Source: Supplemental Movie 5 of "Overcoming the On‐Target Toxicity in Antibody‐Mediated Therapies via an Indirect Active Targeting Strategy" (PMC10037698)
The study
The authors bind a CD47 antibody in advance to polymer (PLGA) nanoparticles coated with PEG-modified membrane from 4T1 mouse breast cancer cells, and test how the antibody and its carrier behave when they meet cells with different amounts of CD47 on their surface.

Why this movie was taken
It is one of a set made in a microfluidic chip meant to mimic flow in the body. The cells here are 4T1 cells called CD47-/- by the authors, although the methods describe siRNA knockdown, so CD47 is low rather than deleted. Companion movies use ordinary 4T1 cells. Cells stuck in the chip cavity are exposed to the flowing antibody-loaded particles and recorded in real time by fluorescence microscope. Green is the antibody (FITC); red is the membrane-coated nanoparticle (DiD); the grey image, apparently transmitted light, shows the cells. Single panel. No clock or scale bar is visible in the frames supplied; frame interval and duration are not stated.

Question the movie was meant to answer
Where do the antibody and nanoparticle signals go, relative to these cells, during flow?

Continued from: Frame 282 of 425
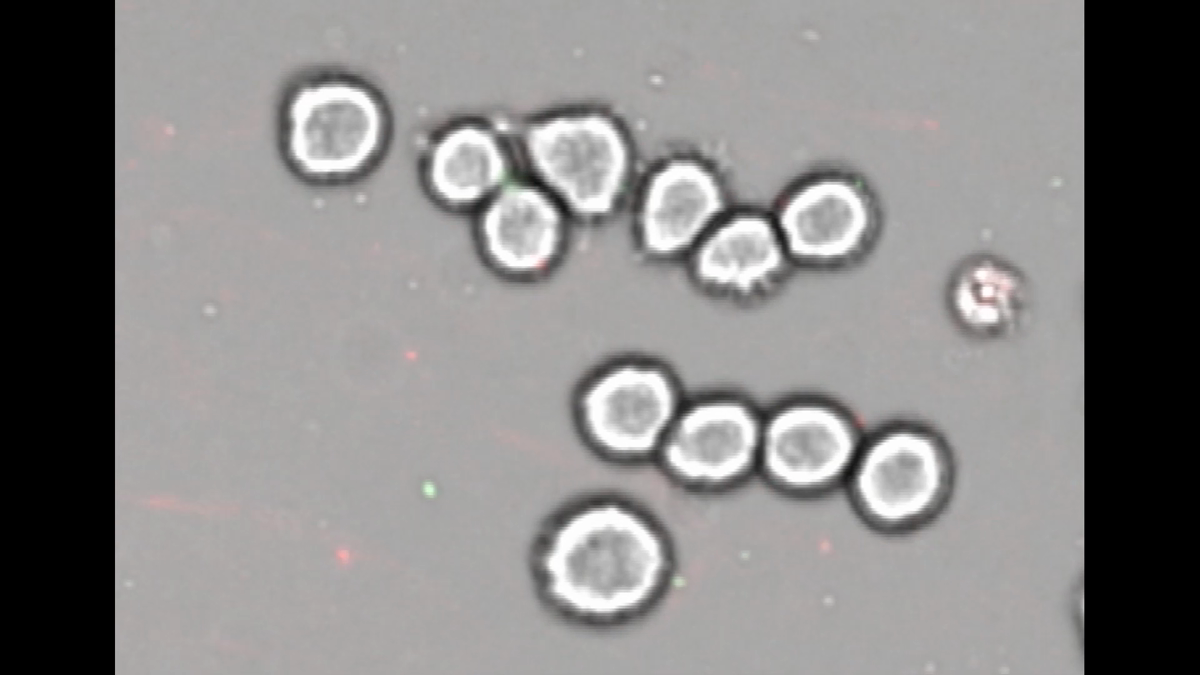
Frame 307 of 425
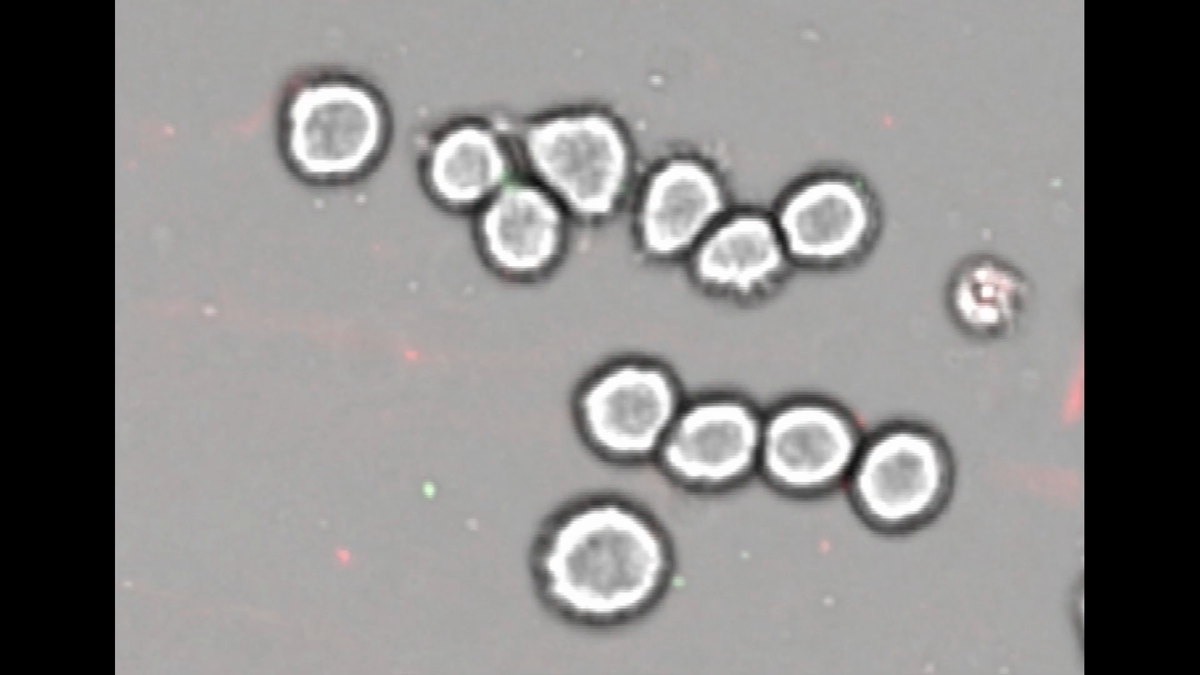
The CD47-low cells again lose carrier from an exposed surface, while a cleft keeps it. The compact DiD spot under the trio's bottom cell is gone at the next exposure and leaves a bare edge, and the small fleck on the upper group's end cell goes with it, so both contacts were short-lived. The fleck where the chain's third and fourth cells meet outlasts several rounds of passing streaks, and faint DiD now also lies on the opposite side of that junction. Wedging between membranes, residual CD47 or sticking to the chip beneath all remain possible.

A new DiD spot appears in open fluid beyond the upper group and holds its place while streaks around it change, so it has probably stuck to the chip. Particles can therefore stay put here without any cell or CD47, which weakens persistence alone as evidence of antibody binding.

Delivery continues: broad streaks cross open fluid, and a faint DiD trail reaches the isolated cell's outer flank, its retention untested. The trio's FITC patch is unchanged, and no antibody rim forms.

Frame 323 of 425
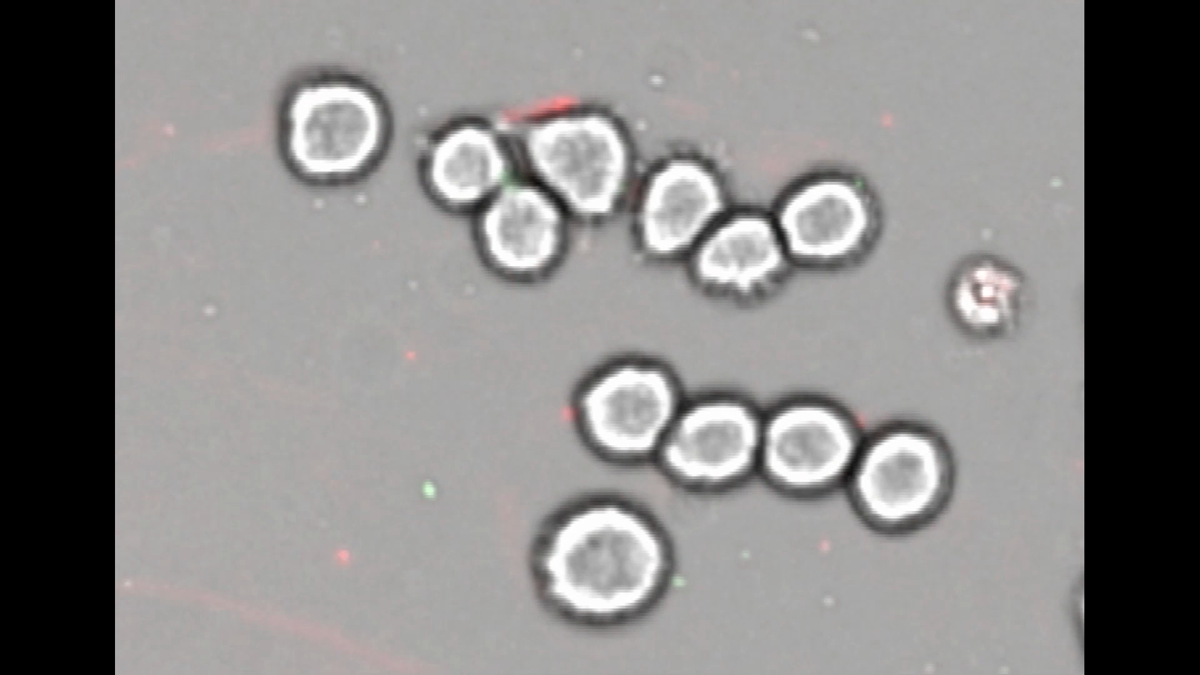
The flow brings carrier into fresh contact with several CD47-low cells after the previous contact failed to last. The DiD trail at the isolated cell's outer flank clears in one step, leaving no evident residue; later a similar faint trail ends at the same side. Repeated arrivals there probably mark a flow line meeting the cell, so where particles touch may be set by hydrodynamics more than by CD47.

By the end, a bright DiD streak lies along the upper edge of the trio's largest cell, starting near the notch with its neighbour. Its smeared shape suggests a clump sliding past rather than held. A compact DiD spot also appears on the outer edge of the chain's first cell. Retention of both is untested, and neither shows FITC.

The cleft between the chain's third and fourth cells loses the fainter DiD on one side but keeps the fleck on the other, so even this junction holds carrier unevenly. The spot beyond the upper group stays fixed, supporting sticking to the chip. The trio's FITC patch is unchanged, and no antibody rim forms.

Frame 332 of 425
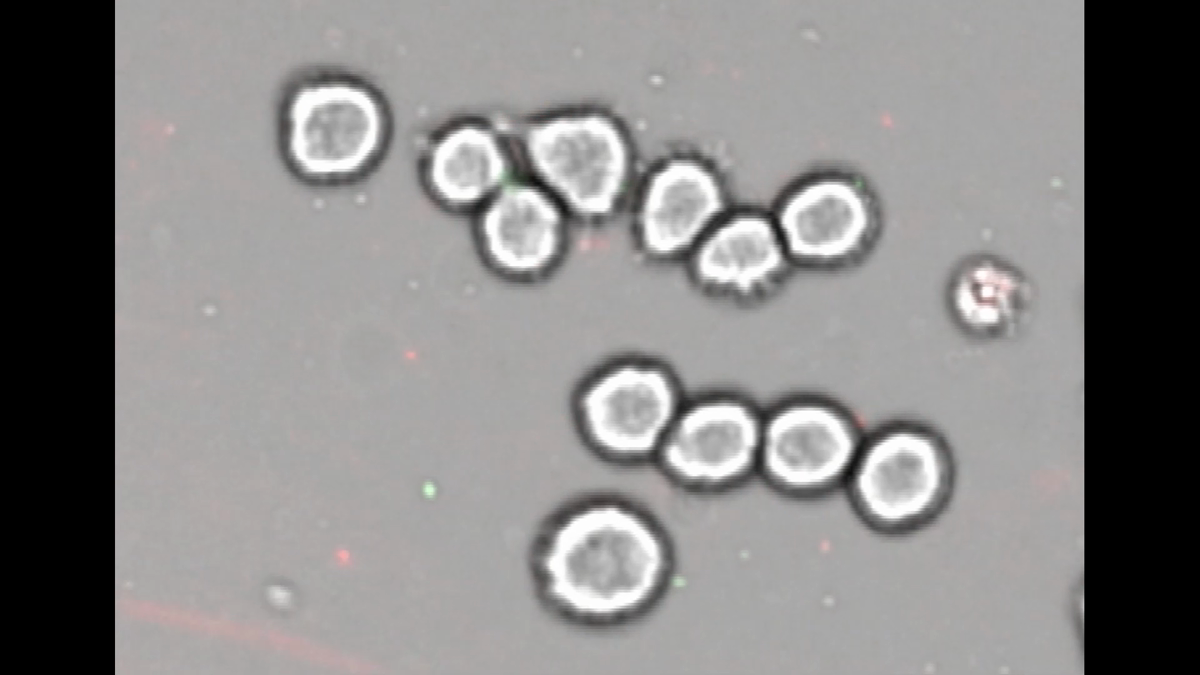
The CD47-low cells fail to hold all three of the contacts left untested, including the brightest. The DiD streak along the upper edge of the trio's largest cell, the compact spot on the chain's first cell and the faint trail at the isolated cell all go in one step, leaving no evident DiD or FITC on the membranes. The streak was therefore probably a clump sliding past. The unsmeared spot may have been briefly slowed, perhaps where flow divides around the chain, but whatever held it was weaker than drag. Their apparent pause beforehand was one repeated exposure, so contact times are unknown.

The fleck between the chain's third and fourth cells survives again, as does the spot stuck beyond the upper group, so loss is selective rather than general fading of DiD. New faint DiD lies just below the trio's largest cell and beyond the chain's end cell, and a streak again crosses the open fluid, so delivery continues. The trio's FITC patch is unchanged, and no antibody rim forms.

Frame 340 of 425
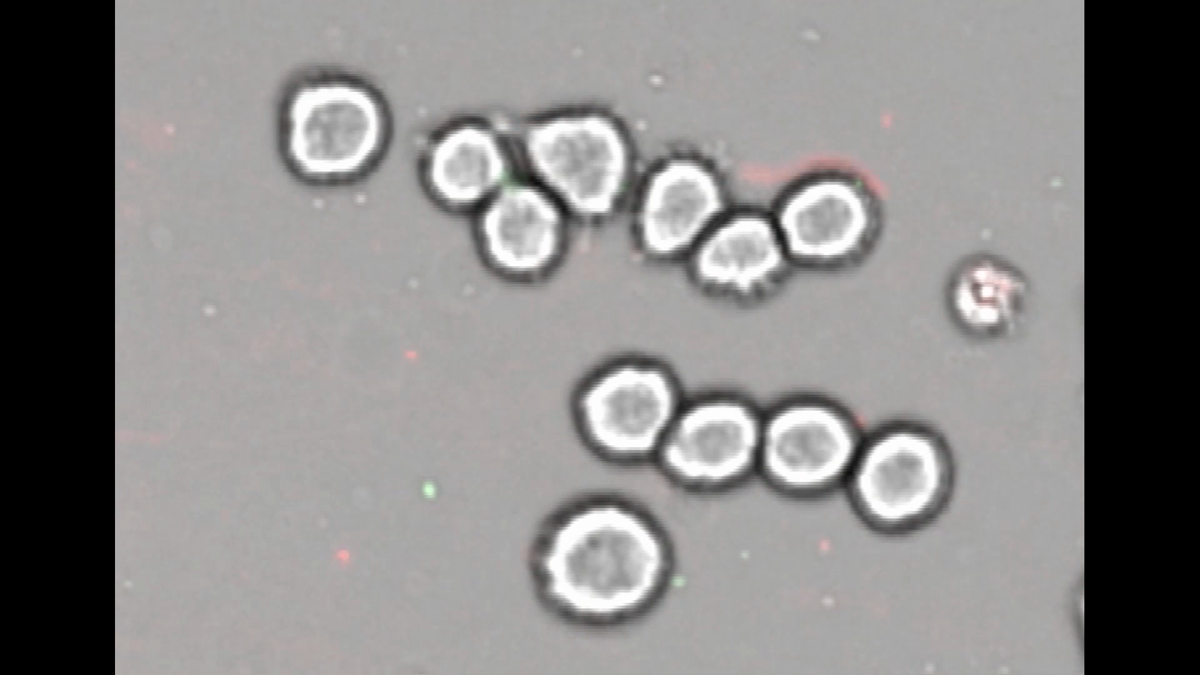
The flow now drives carrier around the end cell of the upper group, the closest and longest pass over a single CD47-low cell in this stretch. A DiD streak begins in open fluid above the notch with its neighbour, then bends over the cell's exposed top and ends at its outer shoulder. A path that follows the cell's contour fits a particle or clump carried on fluid diverted around it. The smear means it was moving during the exposure, so it was not firmly held, though brief tethering or arrest at the far end cannot be excluded until the next view.

The arc runs beside the tiny FITC speck on that cell, which does not visibly brighten, and the streak carries no evident FITC, so antibody transfer is not seen.

Carrier from the previous view again fails to stay: DiD below the trio's largest cell has faded to a trace, and that beyond the chain's end cell is gone. The third–fourth junction fleck, the chip-bound spots and the trio's FITC patch persist.

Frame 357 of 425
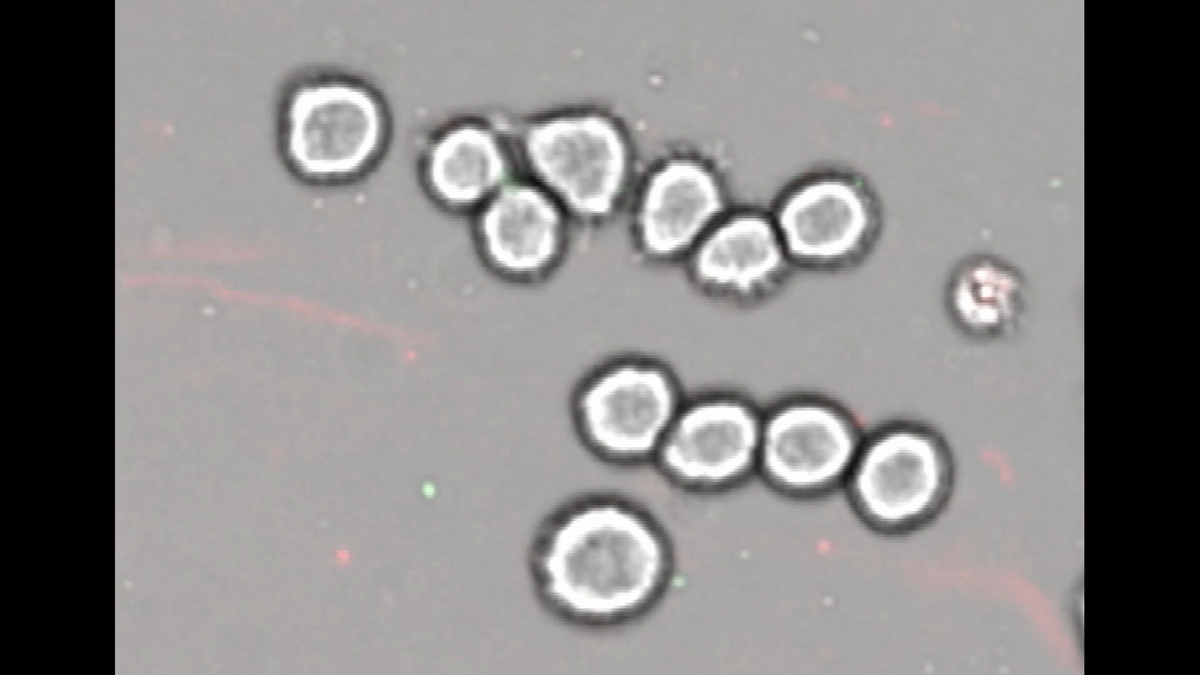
The end cell of the upper group does not keep the carrier that curved over it. The DiD arc goes in one step, leaving or replaced by a small trace on the cell's upper edge, and that trace has faded nearly to background by the end. This answers the open question against lasting arrest. The cell's tiny FITC speck is unchanged, so no antibody gain is evident. Faint DiD along the top of the trio's largest cell and beneath the isolated cell also appears and clears, adding more brief or near-miss encounters.

Carrier then crosses mainly in open fluid. A streak at least two and a half cell diameters long slants toward the space between the two cell groups, with a broader, probably out-of-focus streak beside it. Another bends sharply near a cell at the field's edge, as expected if cells divert the flow. Much of the carrier may therefore be steered around cells, making contacts short whatever their CD47 level.

The third–fourth junction fleck, chip-bound spots and the trio's FITC patch persist, and no antibody rim forms.

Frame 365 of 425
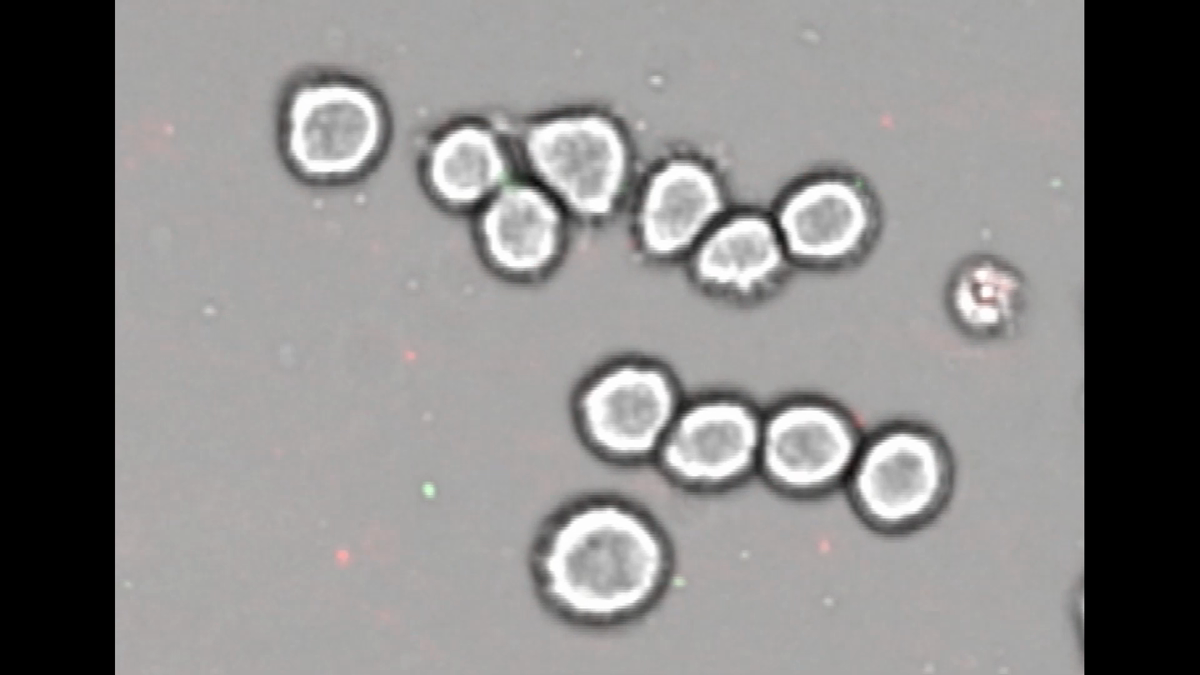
The moving carrier has passed on, leaving a brief view of what this system actually retains. The long streak between the two cell groups, its broad companion, the one bending near the field's edge and the short arc beyond the chain's end cell all clear in one step, confirming particles in transit. Only faint DiD traces replace them, one just below the granular body, so few bright particles were crossing during this exposure. Arrivals have been sporadic throughout, so this need not mean that supply has ended.

With little passing signal to confuse the picture, the CD47-low cells have no DiD rim on their open membranes. The longest-held DiD is the fleck at the chain's third–fourth junction, the diffuse haze in the notch under its first two cells, the granular, probably dying body and spots apparently stuck to the chip. A faint new DiD patch also lies in open fluid beside one of those fixed spots, its retention untested. Retention therefore follows shelter, damage or chip surface more than intact cell membrane, as expected if residual CD47 offers too few bridges, although weak or brief contact would look the same. The trio's FITC patch and the end cell's FITC speck are unchanged, so no antibody build-up is evident.

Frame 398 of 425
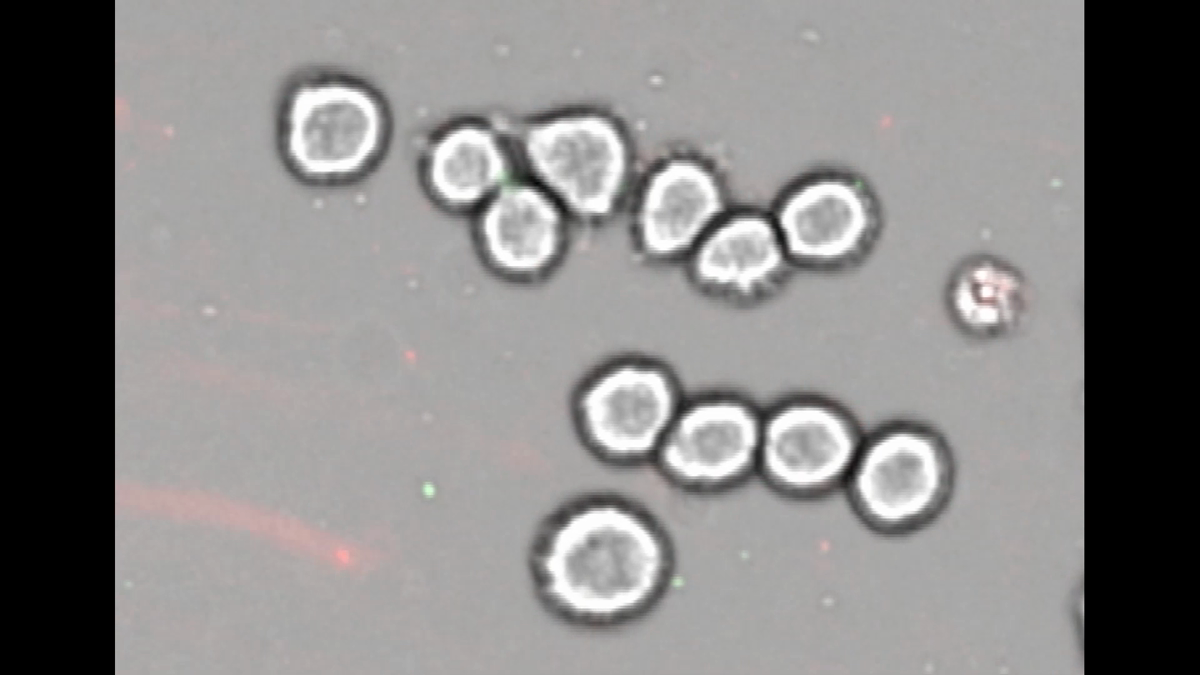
The CD47-low cells have now lost the compact carrier fleck they had held longest. The DiD fleck at the chain's third–fourth junction stays compact at first, then dims and spreads, and is no longer evident at the end of this interval, while DiD spots stuck to the chip remain. Dye fading is therefore an unlikely cause; the particle probably worked loose, although a shift out of focus is possible. Shelter or sparse residual CD47 slowed this carrier's loss without preventing it.

Delivery resumes after the quiet spell. DiD streaks pass beside the large cell, then over the first cell of the upper group, and each clears without a visible residue. A small spot in that group's cleft is also brief. In contrast, the faint DiD patch that settled beside a fixed spot in open fluid persists, so the bare chip takes up carrier that the neighbouring cells do not. Finally, a long, broad streak crosses open fluid and ends at that fixed spot, probably a coincidental overlap, as seen earlier.

The trio's FITC patch and the end cell's speck are unchanged, and no antibody rim forms, so neither signal visibly accumulates on these cells.

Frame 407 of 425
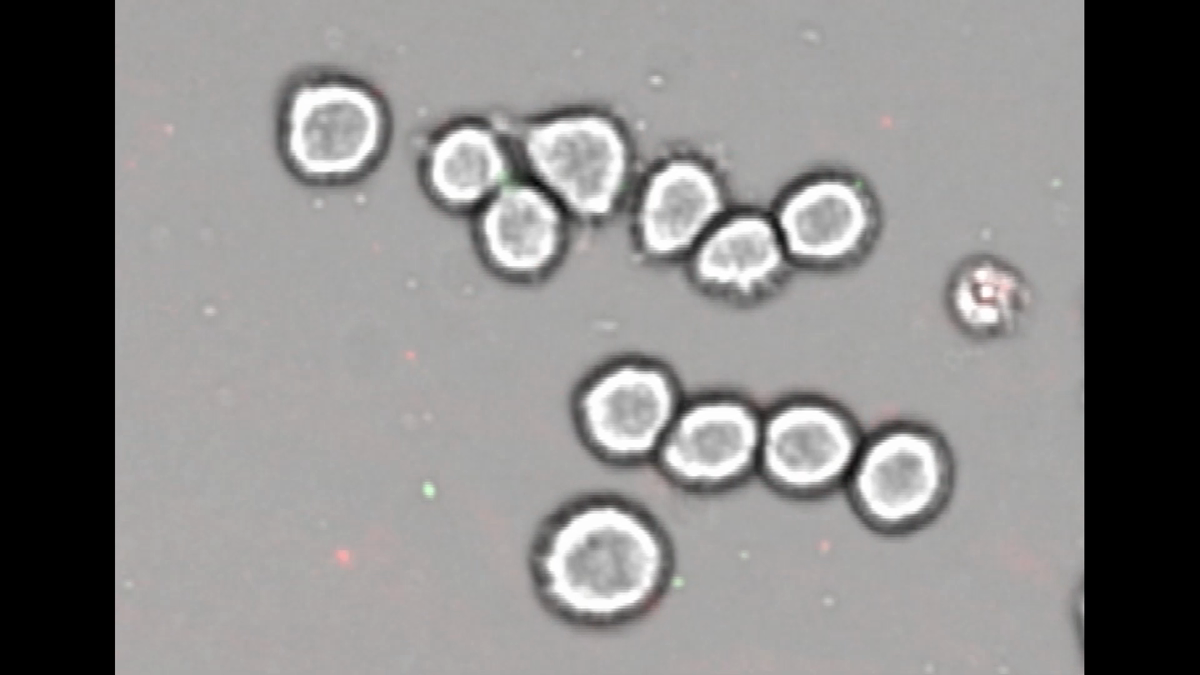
The flow clears its latest carrier without adding any to the CD47-low cells. The long, broad DiD streak and the fainter ones running alongside it vanish in one step, while the spot at the long streak's tip stays exactly where it was. This confirms that a moving, probably out-of-focus particle or clump happened to overlap carrier already stuck to the chip, rather than arriving and stopping there.

That stuck spot also shows that the DiD-bearing material can withstand this flow when its attachment is strong enough. The cells' bare rims therefore suggest weak or too few bonds, as expected with little CD47, although short contact or a membrane surface less sticky than the chip would look the same.

Apart from the old haze in the notch under the chain's first two cells, only faint DiD lies near the cells: a trace at the large cell's lower edge and others along the chain's top, one of them on its end cell just beyond the junction that lost its fleck. All are too weak and new to call binding. The trio's FITC patch and the end cell's speck are unchanged, and no antibody rim forms.

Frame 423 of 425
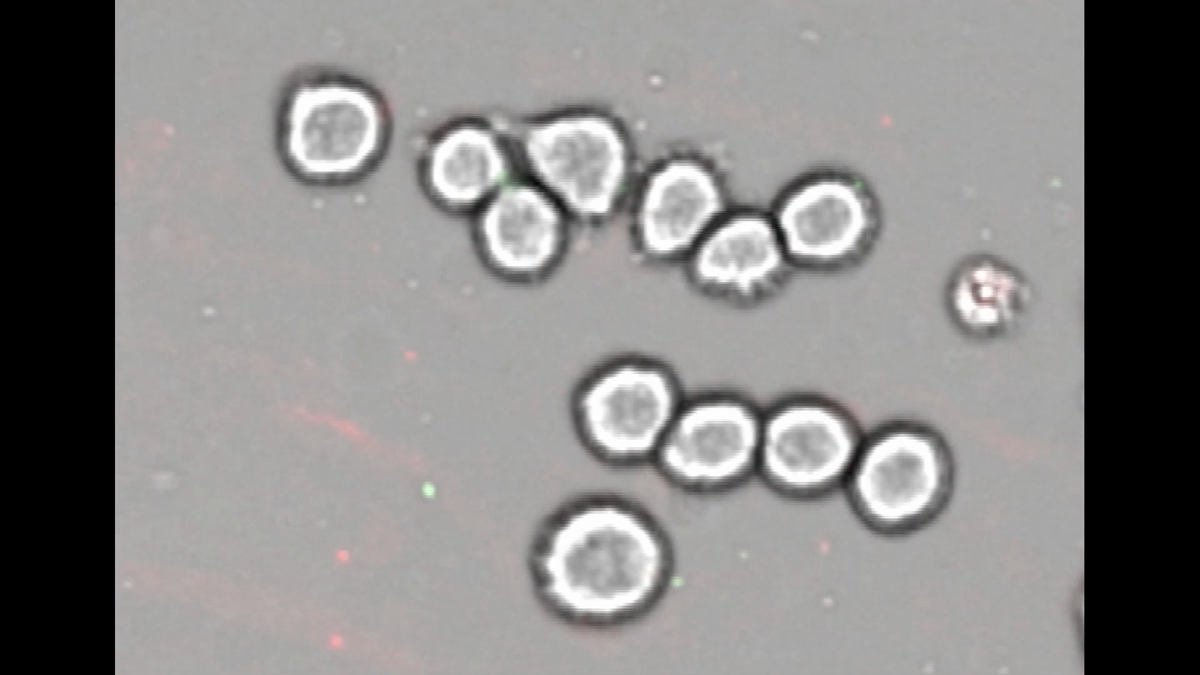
The flow ends the movie much as it began: it still delivers carrier, and the CD47-low cells still show no rim of either signal. The traces at the large cell's lower edge and on the chain's end cell both clear in one step. A separate faint DiD smear then lies along the chain's third cell at the mouth of the third–fourth junction. The two traces differ in place and shape, which fits repeated near passes better than stable binding.

Faint DiD streaks first enter near the field's edge beyond the isolated cell. They are then replaced by a sharper streak and a broad, probably out-of-focus one in open fluid. A small DiD spot now touches the isolated cell's side facing the trio, and a compact spot appears in open fluid; the retention of both is untested.

The trio's FITC patch does not grow; it is about a tenth dimmer than at the start. The specks on the upper group's end cell and the trio's largest cell have brightened slowly, by about a quarter and a half, but from very faint levels, and neither has spread. A little antibody capture or a focus change would both fit. Scarce CD47 could explain the lack of capture and of broad antibody transfer, but brief contact or PEG shielding could contribute.

